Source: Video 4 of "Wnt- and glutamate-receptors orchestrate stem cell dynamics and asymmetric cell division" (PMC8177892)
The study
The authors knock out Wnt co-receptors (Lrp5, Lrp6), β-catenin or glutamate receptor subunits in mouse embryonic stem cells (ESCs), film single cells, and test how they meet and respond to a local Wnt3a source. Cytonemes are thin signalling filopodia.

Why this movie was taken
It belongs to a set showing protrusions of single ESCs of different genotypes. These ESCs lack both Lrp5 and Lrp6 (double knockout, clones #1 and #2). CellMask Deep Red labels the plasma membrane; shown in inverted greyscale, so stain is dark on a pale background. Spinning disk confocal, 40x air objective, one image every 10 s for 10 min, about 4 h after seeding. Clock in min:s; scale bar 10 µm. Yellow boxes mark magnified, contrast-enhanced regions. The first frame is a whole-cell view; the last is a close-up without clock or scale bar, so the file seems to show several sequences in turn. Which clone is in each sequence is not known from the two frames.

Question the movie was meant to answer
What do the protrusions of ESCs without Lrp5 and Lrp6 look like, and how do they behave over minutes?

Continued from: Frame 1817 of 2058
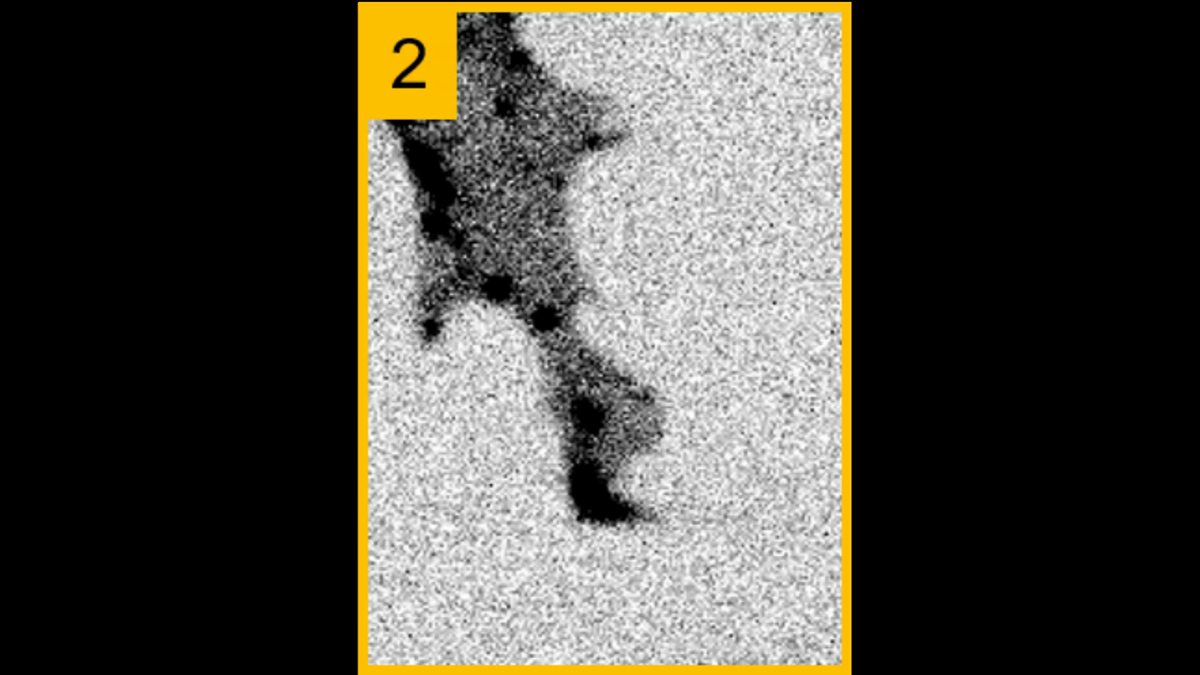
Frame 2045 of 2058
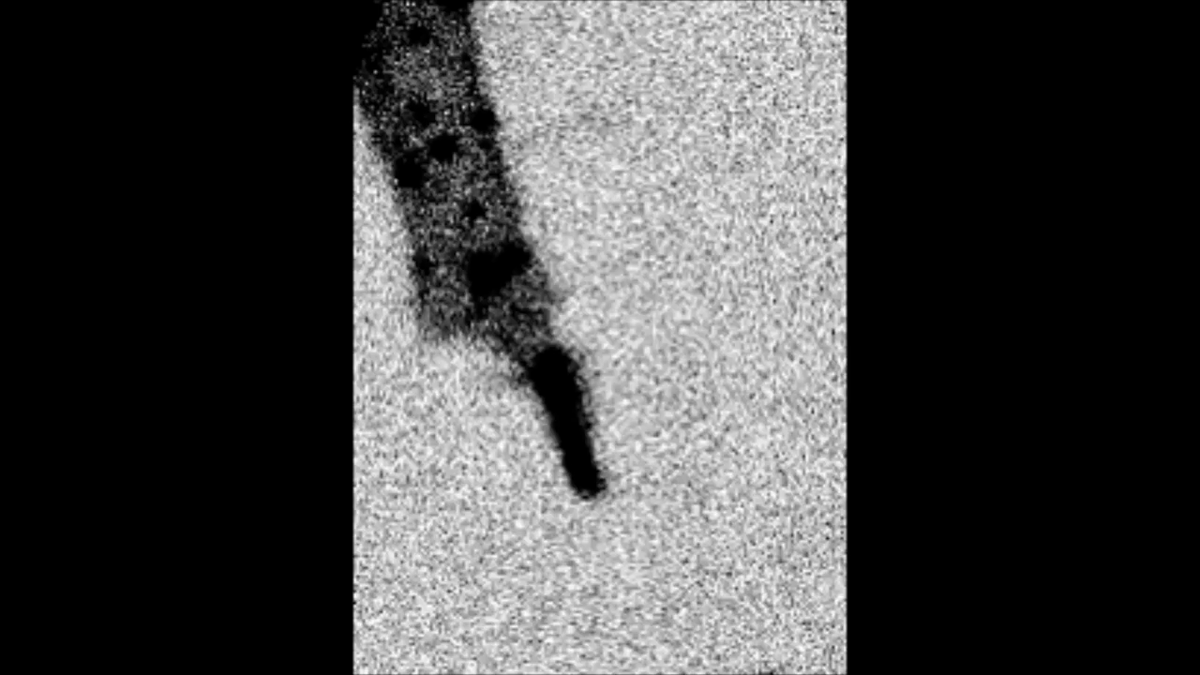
The clone #2 cell first explores with its narrow end, then collapses it into a slim, dense tail, so without Lrp5/6 it can still switch between protruding and consolidating within minutes. The fan enlarges and, within the first minute, sends out a filopodium about as long as the fan and foot together. That process swings, then fades by about three minutes as the fan narrows. The foot meanwhile puts out a short, bead-tipped spike on the opposite side, which lasts over two minutes and carries a hair-fine extension. Then the fan is gone, the flank corner withdraws into a nearly straight edge, and the spur blunts. Not everything is short-lived: the flank spike thins into a filopodium of about 5 µm, which stays in nearly the same place as a faint streak for most of the ten minutes, so it is probably attached along its length or at its tip.

The tip shortens by less than 2 µm, so this end was neither advancing nor yet clearly retreating, which partly answers my earlier question. Probably branched-actin assembly falls while actomyosin tension persists against an anchored tip. Membrane from the lost sheet may fold into the tail, explaining its dense stain, although vesicles could also pack in. Puncta leave the edge and regroup, ending as a large cluster above the tail, probably endosomes.

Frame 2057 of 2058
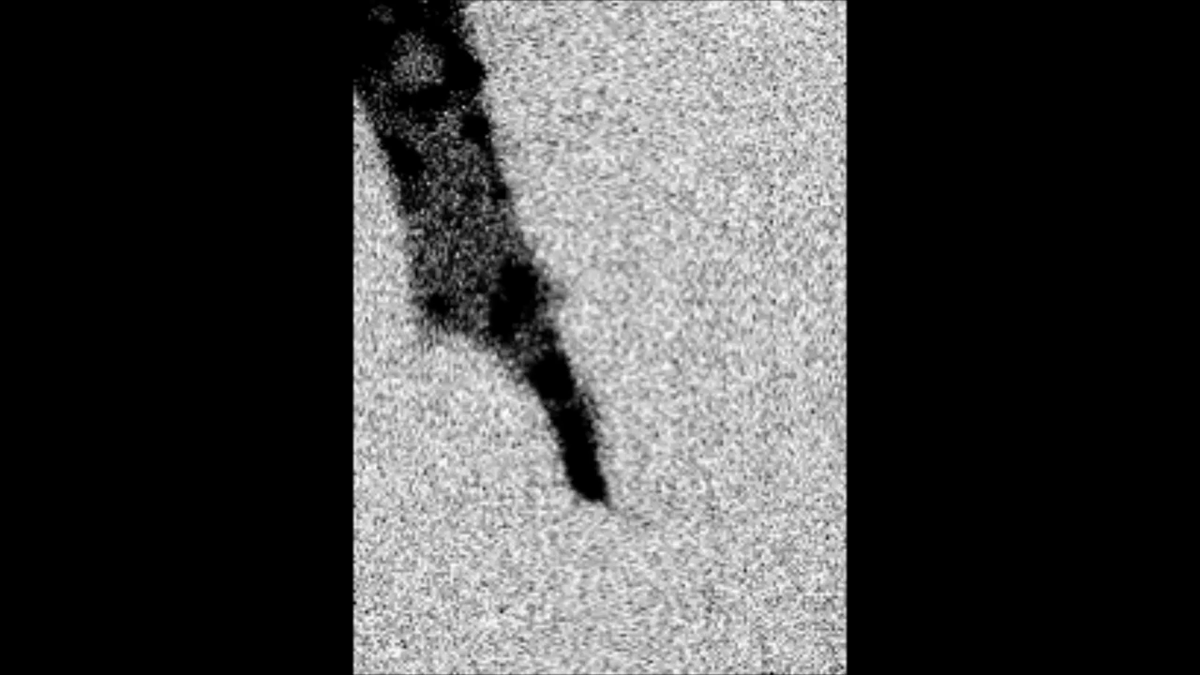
The clone #2 cell ends the movie still active at its narrow end. A faint, hair-fine process appears at the tip of the dense tail and persists for the last few images, so consolidation has not stopped protrusion. It is probably a new filopodium, though a retraction fibre is possible; the tip barely moves. The long-lived flank filopodium is now at the limit of detection, so whether it is withdrawing or only fading with the stain cannot be told.

Within roughly half a minute, the large cluster above the tail divides, realigns along the cell axis and settles nearer the tail. The tail's stain breaks into beads, then partly evens out. Such rapid rearrangement favours packed, mobile vesicles as well as folded membrane, perhaps moved by microtubule motors. Other puncta gather toward the body, so traffic has no single direction.

Across both lone cells, most fine protrusions and sheets form and withdraw within minutes without Lrp5/6, while thick arms and an occasional filopodium persist. This movie cannot show whether their number or lifetime is normal, or whether they could respond to Wnt3a.

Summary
Embryonic stem cells probe their surroundings by assembling actin at the edge, while actomyosin tension between adhesions probably shapes the body. Two lone Lrp5/6-deficient cells, one from each clone, did this for ten minutes each, replayed as enlargements.

The clone #1 cell kept its body in place while its protrusions turned over. Its curved process, about 12 µm long, whipped from side to side, shortened and was gone by about 01:40. Its branched network was reduced to one strand by 04:00 and gone by about 06:20, and a quiet corner sprouted fine processes from about 04:30 that lengthened by 08:20. In the last minute, thin sheets appeared at the tapered end and beside the thick arm.

The clone #2 cell held an arm of about 22 µm at nearly constant length for all ten minutes while side sheets came and went along it, the largest so far at 08:10–09:10 and another at the end. Its narrow end extended a hair-fine filopodium within the first minute, lost much of its fan by 03:20, and was a slim, dense tail from 05:10. Puncta, probably endosomes, moved and regrouped throughout.

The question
The movie partly answers the question. It shows clearly that ESCs without Lrp5/6 can make fine filopodia, branched processes, thin sheets and thick, vesicle-rich arms (frames 241, 849 and 1181). It also shows that most fine protrusions and sheets form and withdraw within minutes, whereas thick arms and their tips stay nearly fixed (frames 425–1089 and 1365–2057). One flank filopodium of clone #2 persisted for most of the sequence. The filmed cell of each clone behaves this way.

A companion film of one wild-type ESC shows the same kinds of structure: a fixed, puncta-filled arm with a dense end, side sheets, and filopodia that come and go. With one cell per clone and one for comparison, normal number, length or lifetime still cannot be judged. No Wnt source is identified, so the movie cannot show which protrusions are signalling cytonemes or how they respond to Wnt3a.

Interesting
1. Side sheets appear in bursts along the clone #2 arm, some shifting toward the body and the last ones toward the tip (frames 1741–1753). They could be local branched-actin bursts; actin waves in young neurites also widen the shaft but travel almost only tipward (PMC4805541). I am confident of the sheets, and doubt a single travelling wave. Film LifeAct with membrane stain at 1–2 s intervals, and inhibit Arp2/3 with CK-666.

2. Stain becomes concentrated in the clone #2 arm's club and its opposite tail, while nearby puncta regroup (frames 1741 and 2045–2057). Vesicles may be stored or exchanged there, though folded membrane would also stain densely. I am moderately sure that vesicles contribute. The wild-type cell's arms also end in dense stain, so this is not special to the knockout. Image Rab5, Rab11 and tubulin markers, use nocodazole, and check by electron microscopy.

3. The first cell's long process meets its own thick arm, its meeting point moves about 8 µm up the arm in some two and a half minutes, and it then disappears (frames 849–1077). I am moderately sure of contact, but have low confidence that contact triggers withdrawal, since crossing or coincidence is possible. Image in three dimensions with sparse membrane labelling, and compare process lifetimes with and without contact across many cells.

